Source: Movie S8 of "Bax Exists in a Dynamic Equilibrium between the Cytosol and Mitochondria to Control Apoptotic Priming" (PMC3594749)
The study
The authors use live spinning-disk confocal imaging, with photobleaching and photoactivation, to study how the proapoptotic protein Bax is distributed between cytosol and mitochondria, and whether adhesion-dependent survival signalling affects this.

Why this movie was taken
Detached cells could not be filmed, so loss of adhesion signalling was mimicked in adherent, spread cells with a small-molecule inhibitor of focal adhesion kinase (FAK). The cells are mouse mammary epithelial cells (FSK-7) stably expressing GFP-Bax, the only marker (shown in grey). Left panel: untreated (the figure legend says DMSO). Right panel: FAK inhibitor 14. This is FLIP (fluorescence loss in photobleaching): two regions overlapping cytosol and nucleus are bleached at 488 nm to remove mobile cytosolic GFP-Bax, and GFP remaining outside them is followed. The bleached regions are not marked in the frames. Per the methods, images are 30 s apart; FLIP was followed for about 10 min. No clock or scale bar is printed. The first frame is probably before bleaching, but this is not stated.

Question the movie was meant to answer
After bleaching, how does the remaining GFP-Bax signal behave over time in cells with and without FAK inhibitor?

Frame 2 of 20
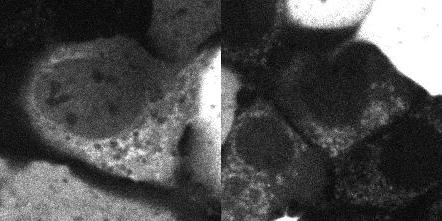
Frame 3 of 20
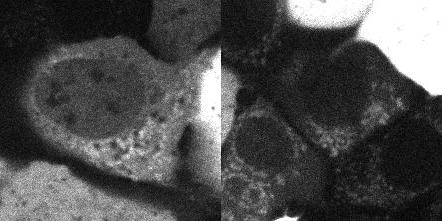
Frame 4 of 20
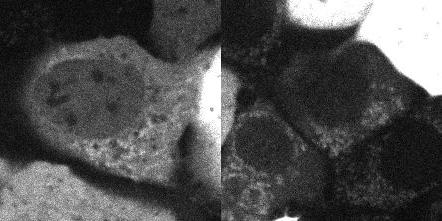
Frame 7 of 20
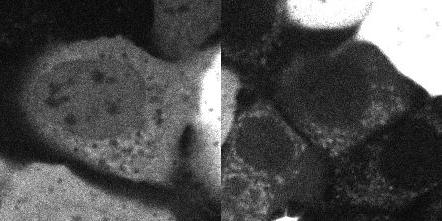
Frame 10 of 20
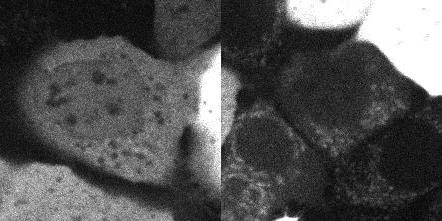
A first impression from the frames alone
FAK inhibition appears to change how much Bax stays bound more than how fast the mobile part leaves. Seen: the control's granular GFP-Bax nearly merges with the diffuse signal by about frame 10. The treated cell's clusters fade early, then level off and stay distinct to the end. The notes put the falling part at a similar half-time of about 2 min in both cells, with wide uncertainty. Inference: Bax may sit in two bound states, one exchanging within minutes and one long-lived, with FAK signalling setting the split. A uniform slowing of release would look different. One cell per condition, unequal soluble signal and possible autofluorescence keep this tentative.

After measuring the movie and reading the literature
Does FAK inhibition lock some Bax on mitochondria?
In the one drug-treated cell filmed, part of the granular Bax signal fades within minutes and nearly half persists, but one film cannot tell truly stuck Bax from slow release or from background granules, and the paper itself already suggests dynamic and stable Bax populations.

Bax cycles between cytosol and mitochondria. The first reader proposed that blocking FAK enlarges a long-lived bound pool without slowing release of the rest. The controls that would decide this are missing: drug-treated cells without GFP-Bax, a mitochondrial marker, longer filming and more than one treated cell.

What is seen: in the single control cell, granules fall from 80 to 13 grey levels above the nucleus (90 s half-time, 16% left). In the single treated cell, one cluster falls from 56 to 26 (97 s) and another from 36 to 21 (211 s); both keep about 45%. Granularity, which needs no reference region, agrees: 41% kept against 69-76%. The treated cell keeps more than all five wild-type GFP-Bax cells measured without FAK inhibitor. So persistence holds in both clusters, but a matched half-time in only one of two. Drift, saturation and fading do not explain it.

What is untested is the cause. The reader's own refutation test gave a split answer. A dim unbleached neighbour has steady granules 18-19 levels above its nucleus; removing that floor leaves 21% and about 5-7%. A second dim neighbour has a floor of 9, and 37% remains. Against a general floor, an equally dim untreated cell in Movie S1 falls to 3.5, and dim-area granularity in the drug panel is within the range of other panels. Either neighbour might itself hold stable Bax.

Rate and split are also hard to separate here. The slow S184V mutant leaves 30% with 187 s by my measure, far from the paper's 600 s, so a slow process can look plateaued and my half-times are not theirs. The best joint model lets both rate and plateau vary. In the right cluster, raw signal drops only about 10%, as in an unbleached neighbour, so nuclear refilling causes much of its apparent fall.

The paper reports nearly abolished dissociation, with eleven treated cells near 92%. My curve depends on outlines and background choice and does not overturn that. Its Discussion already offers a dynamic and a stable Bax population, the latter expected to grow when survival signals fall. Later papers opened treat bound fractions of Bcl-XL relatives and show loosely held and integral Bax leaving with similar kinetics.

Verdict: observation partly confirmed, mechanism undecided between background floor, stable pool and slowed release, and the idea already in print in the source.

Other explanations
1. Real stable Bax fraction raised by FAK inhibition (about 25%). For: the 1 treated cell keeps more than all 5 wild-type cells measured without the drug; A decays at the control rate then levels; 37% remains after subtracting the smaller floor. Against: larger floor removes nearly all of B's residual; B is about twofold slower; shared-rate model is not the best fit.
2. Release slowed overall, as the paper concludes (about 25%). For: B 211 s; after the larger floor is removed B fits a single rate of 191 s; the paper's slow mutant S184V gives 187 s with 30% residual by the same measure, so slow release also looks partly plateaued in 9.5 min. Against: A's early phase matches control; A prefers a plateau by dAIC 28 even after subtraction; zero-plateau fits of unsubtracted curves are poor.
3. Reference effect of nuclear refilling as main cause (about 10%). For: raw B hardly falls more than an unbleached neighbour. Against: A's raw loss 86 to 66 and granularity loss in both clusters.
Drift, focus or acquisition fading as main cause: not supported; fixed S184V keeps 98% and neighbours 79-92%.

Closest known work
PMC3594749 (source, opened) is nearest: same experiment, and its Discussion already proposes dynamic and stable Bax populations shifted by survival signals. Left as new: only the single-cell description of a decay followed by a plateau under FAK inhibitor, with origin unresolved.
PMC9613888 (opened, passages): says Bax retrotranslocation slows with reduced kinase signalling; immobile fractions analysed for Bcl-XL, Bcl-W, Bcl-2, not for Bax under FAK inhibition.
PMC5020405 (opened, passages): membrane-associated and membrane-integral Bax leave isolated mitochondria with similar kinetics, which speaks against those two forms being the fast and slow pools; no FAK manipulation.
PMC5864878, PMC9892840: seen in searches only.

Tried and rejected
Correction: in checks I labelled mmc4 cells 'S2'; the images match Fig 1D, so it is Movie S3.
Local cytosol reference in the treated cell: contaminated by a saturated neighbour. Control cytosol reference: refills from the bleached area in about 60 s and gives a misleading 30 s half-time.
Single shared rate and plateau: AIC 179.
Drug-specific granular fluorescence: window scan gave no support.
S9 and S3 fits go below zero against the nucleus, so plateaus there mean only 'no persistent excess'; my S9 half-time (156 s) also exceeds the paper's 80 s, and my S184V one (187 s) is well below its 600 s, so my half-times are not interchangeable with theirs.
Autofluorescence literature: nothing specific to FAK inhibitor 14.

